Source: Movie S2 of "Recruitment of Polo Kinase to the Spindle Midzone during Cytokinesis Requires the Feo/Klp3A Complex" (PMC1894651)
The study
The authors film cultured Drosophila S2 cells (DMEL strain) carrying a GFP-tagged protein as they divide. They use RNAi to deplete microtubule-associated proteins and kinesins, one at a time, and test whether this changes where Polo, a protein kinase with several roles in cell division, is found in the cell.

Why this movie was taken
It is the control for the RNAi movies, from cells given no double-stranded RNA. The cells stably express Polo kinase tagged with GFP at its C-terminal end, under the Actin5C promoter. The single grey channel is GFP: brighter means more Polo::GFP. No DNA or microtubule marker is shown. There is one panel, and filming starts in prometaphase. Each frame is a maximum projection of 10 spinning-disk confocal sections 1 µm apart, taken with a 100x lens at 25°C, one every 30 s; 88 frames cover about 44 min. No clock or scale bar is seen in the two frames checked.

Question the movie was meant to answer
Where is Polo::GFP in an untreated cell as it divides, and how does its distribution change over time?

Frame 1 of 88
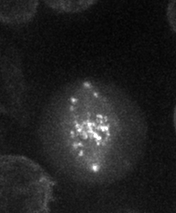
Polo kinase works at several stations in a dividing cell. At centrosomes it promotes maturation and microtubule nucleation; at kinetochores, the protein platforms where chromosomes attach to microtubules, it helps regulate attachment. Other work shows that its polo-box domain docks onto partners, often ones already phosphorylated, so its location reports where those docking sites are available. Later in division, Polo family kinases usually move to the central spindle and help trigger cytokinesis. This untreated cell gives the baseline for asking whether microtubule-associated proteins or kinesins place Polo at these sites.

The cell is in prometaphase, with a bipolar spindle already built but its chromosomes not all aligned. Polo::GFP marks one focus at each end of the spindle, most likely the centrosomes, and a dense cluster of puncta midway between them, most likely kinetochores gathering at the equator. A few puncta lie well away from this cluster, including some close to one pole, and are probably kinetochores of chromosomes still to congress. Such chromosomes would normally keep the spindle checkpoint active and delay anaphase. Fainter Polo fills the spindle region and cytoplasm. The neighbours lack these bright foci, as expected if they are in interphase.

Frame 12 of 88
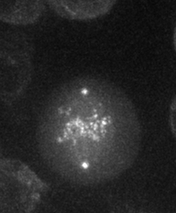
The cell is still congressing its chromosomes and has not entered anaphase 5.5 min on. The outlying kinetochores nearest one pole have drawn in to the edge of the equatorial cluster, and those on one flank near the other pole have moved partway. A small group on the opposite flank still lags, so the plate is incomplete. Congression usually combines kinesin-driven movement with kinetochore-microtubule dynamics, which this movie cannot separate.

Polo::GFP has weakened at many kinetochores, while both centrosomes stay bright, so bleaching alone is an unlikely cause. In other cells, kinetochore Polo family kinase falls as stable bipolar attachments form, and that is probably under way here. The lagging group has dimmed too, however, so position alone does not set the level.

The poles have moved roughly a tenth closer together and the kinetochore cluster has widened across the spindle. This may be real spindle shortening, though tilt in the projection could contribute.

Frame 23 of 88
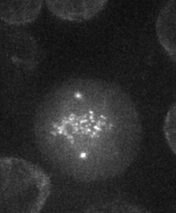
The cell has brought its last obvious outlying kinetochores into the equatorial band, yet 11 min into the movie it is still before anaphase. The lagging flank group moved in over roughly the first two to three minutes. On the other flank a faint punctum that was near one pole at about 7 min, probably another late kinetochore, travelled along the spindle edge, brightened briefly and merged with the band by 9 min. Both support slow congression rather than failed attachment. No separation into two sets follows. Some kinetochores may still lack stable attachment and keep the checkpoint on, but Polo::GFP alone cannot show this.

Polo stays on many kinetochores, with individual puncta varying in brightness and no clear further overall loss. Arrival at the equator therefore does not strip it off, and the earlier decline has not simply continued.

The poles draw steadily closer, now nearly a fifth nearer than at the last note. The kinetochores also spread into a broader, open band with a Polo-poor gap, perhaps filled by chromosome arms. This makes spindle tilting a more likely contributor, alongside possible true shortening; the projection cannot separate them.

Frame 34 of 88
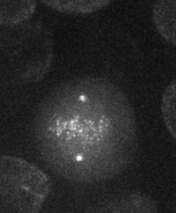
The cell is tidying its chromosomes into a more even metaphase-like plate, but 16.5 min into the movie it still has not entered anaphase. A short string of kinetochores that projected toward one pole is drawn into the band over about the first four minutes, and the Polo-poor gap closes. The sister kinetochores have not separated into two sets.

Polo::GFP looks about a fifth fainter at the kinetochores over the last two minutes or so, and puncta across the plate become less distinct. One centrosome fades by a similar fraction at the same time, while the other keeps its brightness. A shift of part of the spindle out of focus would explain this as well as loss from kinetochores, so it is not yet good evidence that Polo's docking sites are declining as attachments mature. Attachment is not visible here.

The distance between the poles has hardly changed overall, so the earlier apparent shortening has stopped, and there is no anaphase-like elongation.

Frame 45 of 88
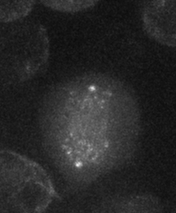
The cell enters anaphase, but first one small Polo::GFP body makes an excursion. At about 17 min a punctum, probably a kinetochore, appears between the plate and one pole, comes close to that centrosome by 18.5 min, then moves back toward the plate by 20 min. Its out-and-back path suggests motion along spindle microtubules, perhaps an unstable attachment being corrected, though without a chromosome marker it could be another Polo-rich particle. The plate loosens just after it returns, which fits a checkpoint held on by a last unattached kinetochore, but only as a coincidence in one cell.

The plate holds until about 20 min, is in two still overlapping sets by 21 min, and a minute later the sets lie close to opposite poles. Presumably separase has cut cohesin. The kinetochores approach the poles (anaphase A) while the spindle lengthens by about a quarter (anaphase B), mostly in that last minute.

Kinetochore puncta sharpen again early in this interval, then fade as the sisters part, though Polo::GFP stays on the segregating kinetochores. Both centrosomes also look dimmer at the end, from Polo loss or a focus shift. Diffuse Polo fills the zone between the sets, possibly an early move toward the central spindle, but no distinct midzone band has formed.

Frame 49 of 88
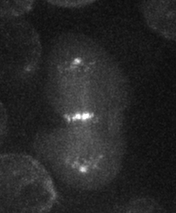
The cell is in late anaphase, assembling its central spindle, the antiparallel microtubule array between the separated chromosomes, and Polo::GFP is loading onto it. Faint Polo streaks along the spindle axis become scattered midzone puncta by 23 min, then sharpen within a minute into a narrow equatorial band brighter than either centrosome. Kinetochores near the poles keep only weak Polo, and none are seen travelling back, so the band is probably recruited from the diffuse pool as falling Cdk1 activity allows new docking sites. In other cells, midzone proteins such as PRC1 and kinesin-6 motors provide these sites.

The poles move over 40% further apart as anaphase B continues and the cell elongates. A furrow begins to indent one flank at the band's level, while the opposite side has barely moved. The band also shortens across the cell, probably as microtubule bundles gather together.

The centrosomes dim further to about 23–23.5 min, then regain most but not all of their metaphase brightness by 24 min. Their dimming was therefore probably mostly focus.

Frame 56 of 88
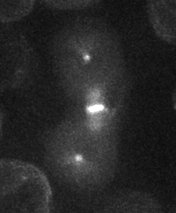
The cell is moving from late anaphase into cytokinesis: the furrow closes mostly from one flank and gathers the central spindle as it comes in. The Polo::GFP band fuses from beads into a bar about 40% shorter across the cell and is carried toward the opposite flank, which indents far less. On that open side, faint puncta appear at the band's level at about 24.5 min, lined up toward the cortex. They then shift closer to the bar and dwindle by 27.5 min, as expected if they sit on peripheral microtubule bundles that are being swept into it, though some may simply lose Polo.

Polo also brightens on either side of the bar, and the long streaks seen earlier give way to two short blocks. Polo is probably coating central-spindle bundles that are shortening or detaching from the poles. In D-Mel cells filmed with tubulin, Polo-GFP does coat these microtubules in telophase (PMC11682627). In other cells, Polo here helps activate Pebble/Ect2 and RhoA; neither is visible in this movie.

Kinetochore puncta vanish by about 26 min, while the centrosomes stay bright, so the loss is selective. Spindle elongation peaks around 25–26 min, then the centrosomes move back toward the midzone by roughly a tenth, although tilt could contribute.

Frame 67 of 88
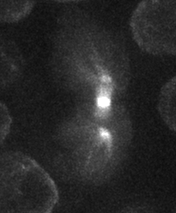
The cell is well into cytokinesis, squeezing its central spindle into a midbody-like bridge. The furrow now cuts in from both sides, separating two rounded daughters, and the Polo::GFP bar becomes a compact, nearly round mass by about 31 min, probably as the ring bundles the overlapping microtubules. Polo therefore persists at the midzone during compaction. The bar's brief dimming near 28.5 min reverses, so it was probably focus rather than loss.

The centrosomes swing back toward the midzone, roughly halving their separation, mostly by 29.5 min, then level off and drift slightly apart at the end. The daughters do not shorten to match, so this is mainly real movement, and tilt matters less than I suggested earlier. Motors pulling on astral microtubules may drive it, though none are visible.

Polo also marks streaks fanning from the centrosomes, probably along microtubules. In one daughter they flank a darker region, perhaps the re-forming nucleus. The other daughter's centrosome focus has become more diffuse, but the polar pool clearly persists.

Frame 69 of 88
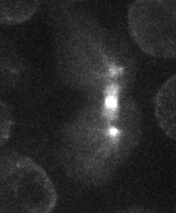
The dividing cell keeps its midbody-like bridge while the centrosomes reposition, now independently of each other. In one minute the centrosome with the diffuse focus moves about a third further from the midzone, opening a clear gap to the Polo-coated bundle, while its partner edges slightly closer. Their separation grows by about a tenth, continuing the slight drift apart. This asymmetry fits separate astral microtubule pulling or pushing in each daughter better than a spindle still elongating as one unit, though no forces are visible.

Polo::GFP remains concentrated in the central mass, which becomes slightly longer than wide, probably as the bundle is squeezed or stretched. The flanking blocks persist, so Polo still coats the bundle beyond its core. The whole bridge shifts sideways with the daughters.

The compact centrosome rounds up, while the other appears two-lobed, perhaps separating centrioles or overlapping microtubules. The streaks around the darker region fade, weakening my suggestion that they outlined a re-forming nucleus.

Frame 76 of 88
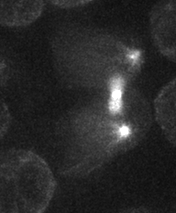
The daughters keep their bridge through 37.5 min while both centrosomes now move away from it, so the earlier approach to the midzone is partly reversing. The dimmer one ends about two-fifths farther from the bridge centre and the brighter one about a fifth farther, and both shift off its axis toward the same flank. The dimmer one swings aside rapidly relative to the bridge near 36.5 min, which favours separate astral forces over an elongating spindle. Faint Polo streaks run from the brighter centrosome to its daughter's far, now tapered end. They are probably long microtubules, although they could partly trace the cell edge as the daughter spreads.

Polo::GFP builds up around both centrosomes, by roughly a quarter at the brighter one and two-fifths at the other, while neighbouring cells do not brighten to match. The asters are probably recruiting Polo, or gathering Polo-coated microtubules. The formerly diffuse centrosome also becomes more compact, weakening my suggestion of separating centrioles.

Polo also spreads more evenly along the bridge: the blocks beside the core brighten relative to it, especially on the brighter centrosome's side, while the bundle lengthens only slightly. In D-Mel cells the flanking microtubule pool depends on the protein Map205, unlike the midbody core (PMC11682627). No abscission is visible.

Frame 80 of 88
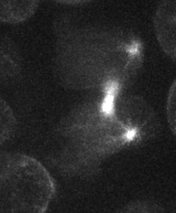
The daughters are still joined, but their centrosomes are no longer lined up with the bridge. Over these two minutes the dimmer centrosome ends about a quarter farther from the bridge centre and the brighter one about a tenth farther. The bundle itself barely changes length, so it is not elongating to push them. The bridge also shifts sideways and pivots relative to both centrosomes, probably as the daughters change shape and astral microtubules pull or push.

A faint Polo streak now joins the brighter centrosome to the near end of the bundle, and a weaker one points from its partner toward the bridge. These are probably microtubules still linking the asters to the bundle. The earlier streaks to the tapered end have blurred.

Polo::GFP along the bridge becomes lopsided, with the brightest part moving from the middle into the half facing the brighter centrosome. This may be redistribution, although tilt or focus could contribute. No abscission is visible.

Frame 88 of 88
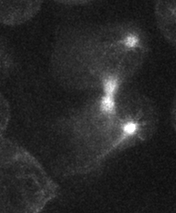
The daughters hold their bridge to the end of the movie at 43.5 min, but its middle is now narrower and poorer in Polo. From about 41 min the Polo::GFP bar resolves into two lobes joined by a fainter waist, without lengthening. The bright midzone core has given way to Polo on either side of the centre, probably because the furrow has tightened or midbody material has reduced Polo there. The brighter half dims, so the lopsidedness lessens, but it does not disappear: the lobe nearer the brighter centrosome still holds more Polo. That centrosome stays bright, so selective Polo loss from the bridge is likely, although focus could contribute. In human cells, loss of the Polo family kinase PLK1 from the midbody precedes recruitment of abscission machinery (PMC5058720), but no abscission is visible here.

The Polo link from this centrosome to the bundle fades within the first minute or so. Its partner's streak toward the bridge swings outward by about 41 min to curve along the cell edge, then fades, so these contacts are short-lived. A streak toward the tapered end sharpens, supporting a microtubule bundle, perhaps along the cortex. The brighter centrosome edges toward the bridge while its partner moves slightly away, again favouring separate astral forces.

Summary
Polo kinase docks on successive structures as the cell cycle machinery changes their binding sites, so its location tracks the stage of division. At 0 min (prometaphase) Polo::GFP marks two probable centrosomes and many probable kinetochores, some not yet at the equator. Kinetochore Polo weakens over the first 6 min as chromosomes congress, and the last obvious outliers reach the plate by about 9 min. From 17 to 20 min one punctum, probably a kinetochore, travels from near the plate toward a pole and back; sister kinetochores then separate at about 20–21 min, still carrying faint Polo, and the spindle lengthens. From about 23 min Polo appears in the midzone, forming a sharp equatorial band by 24 min, and by about 26 min kinetochore puncta are gone. A furrow that closes first from one flank gathers the band into a bar (27.5 min) and then a compact midbody-like mass (about 31 min). The centrosomes meanwhile move back toward the midzone, gain Polo, and later move partly away. At 43.5 min the daughters are still joined by a two-lobed, Polo-rich bridge, and abscission is not seen.

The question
In this untreated cell, Polo::GFP is on centrosomes and kinetochores in prometaphase (frame 1). It weakens at kinetochores during congression (frames 1–12; the dip at frame 34 was probably partly focus), falls further as sisters separate (frames 41–45), loads onto the central spindle (frames 47–49) and concentrates in the bar and midbody-like bridge (frames 56–88). Centrosomes keep Polo throughout, apart from dimming that was probably mostly focus, and from about frame 60 to 76 their signal roughly doubles.

The movie answers the sequence clearly for one cell. It answers identity only partly: with no DNA, kinetochore or microtubule marker, structures are inferred from position and behaviour. It cannot show cell-to-cell variation, whether Actin5C-driven levels alter the pattern, or which proteins place Polo.

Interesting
1. The centrosomes roughly halve their separation, mostly between 27.5 and 29.5 min, then move apart unequally and off the bridge axis. Astral microtubules and cortical motors may reposition them separately. The movement is fairly certain, the cause is not, and it varies: in the study's other Polo::GFP movie (Movie S1) one centrosome nears the bridge while its partner stays far away to the end of filming. In mammalian cells centriole movement to the bridge is likewise occasional (PMC2893098). Tubulin imaging with dynein depletion, or laser cutting of asters, would test the cause.

2. The bridge's bright Polo core (frame 69) becomes two lobes with a fainter waist (frame 88). Polo may leave the overlap before abscission, or the narrowing may simply leave less material there. I am moderately sure of the pattern, though focus may contribute. Co-imaging Polo with Pavarotti or Feo, measuring their ratio and photobleaching each lobe would help.

3. Polo lines streaks from the centrosomes and the bundle beside the core, most clearly one long streak in frame 88. In D-Mel cells filmed with tubulin, Polo-GFP coats microtubules during telophase and cytokinesis, and this pool depends on the microtubule-associated protein Map205 (PMC11682627). That makes microtubules the likely identity here, though this movie does not show them. Depleting Map205 should remove the streaks and flanking blocks but spare the midbody core.

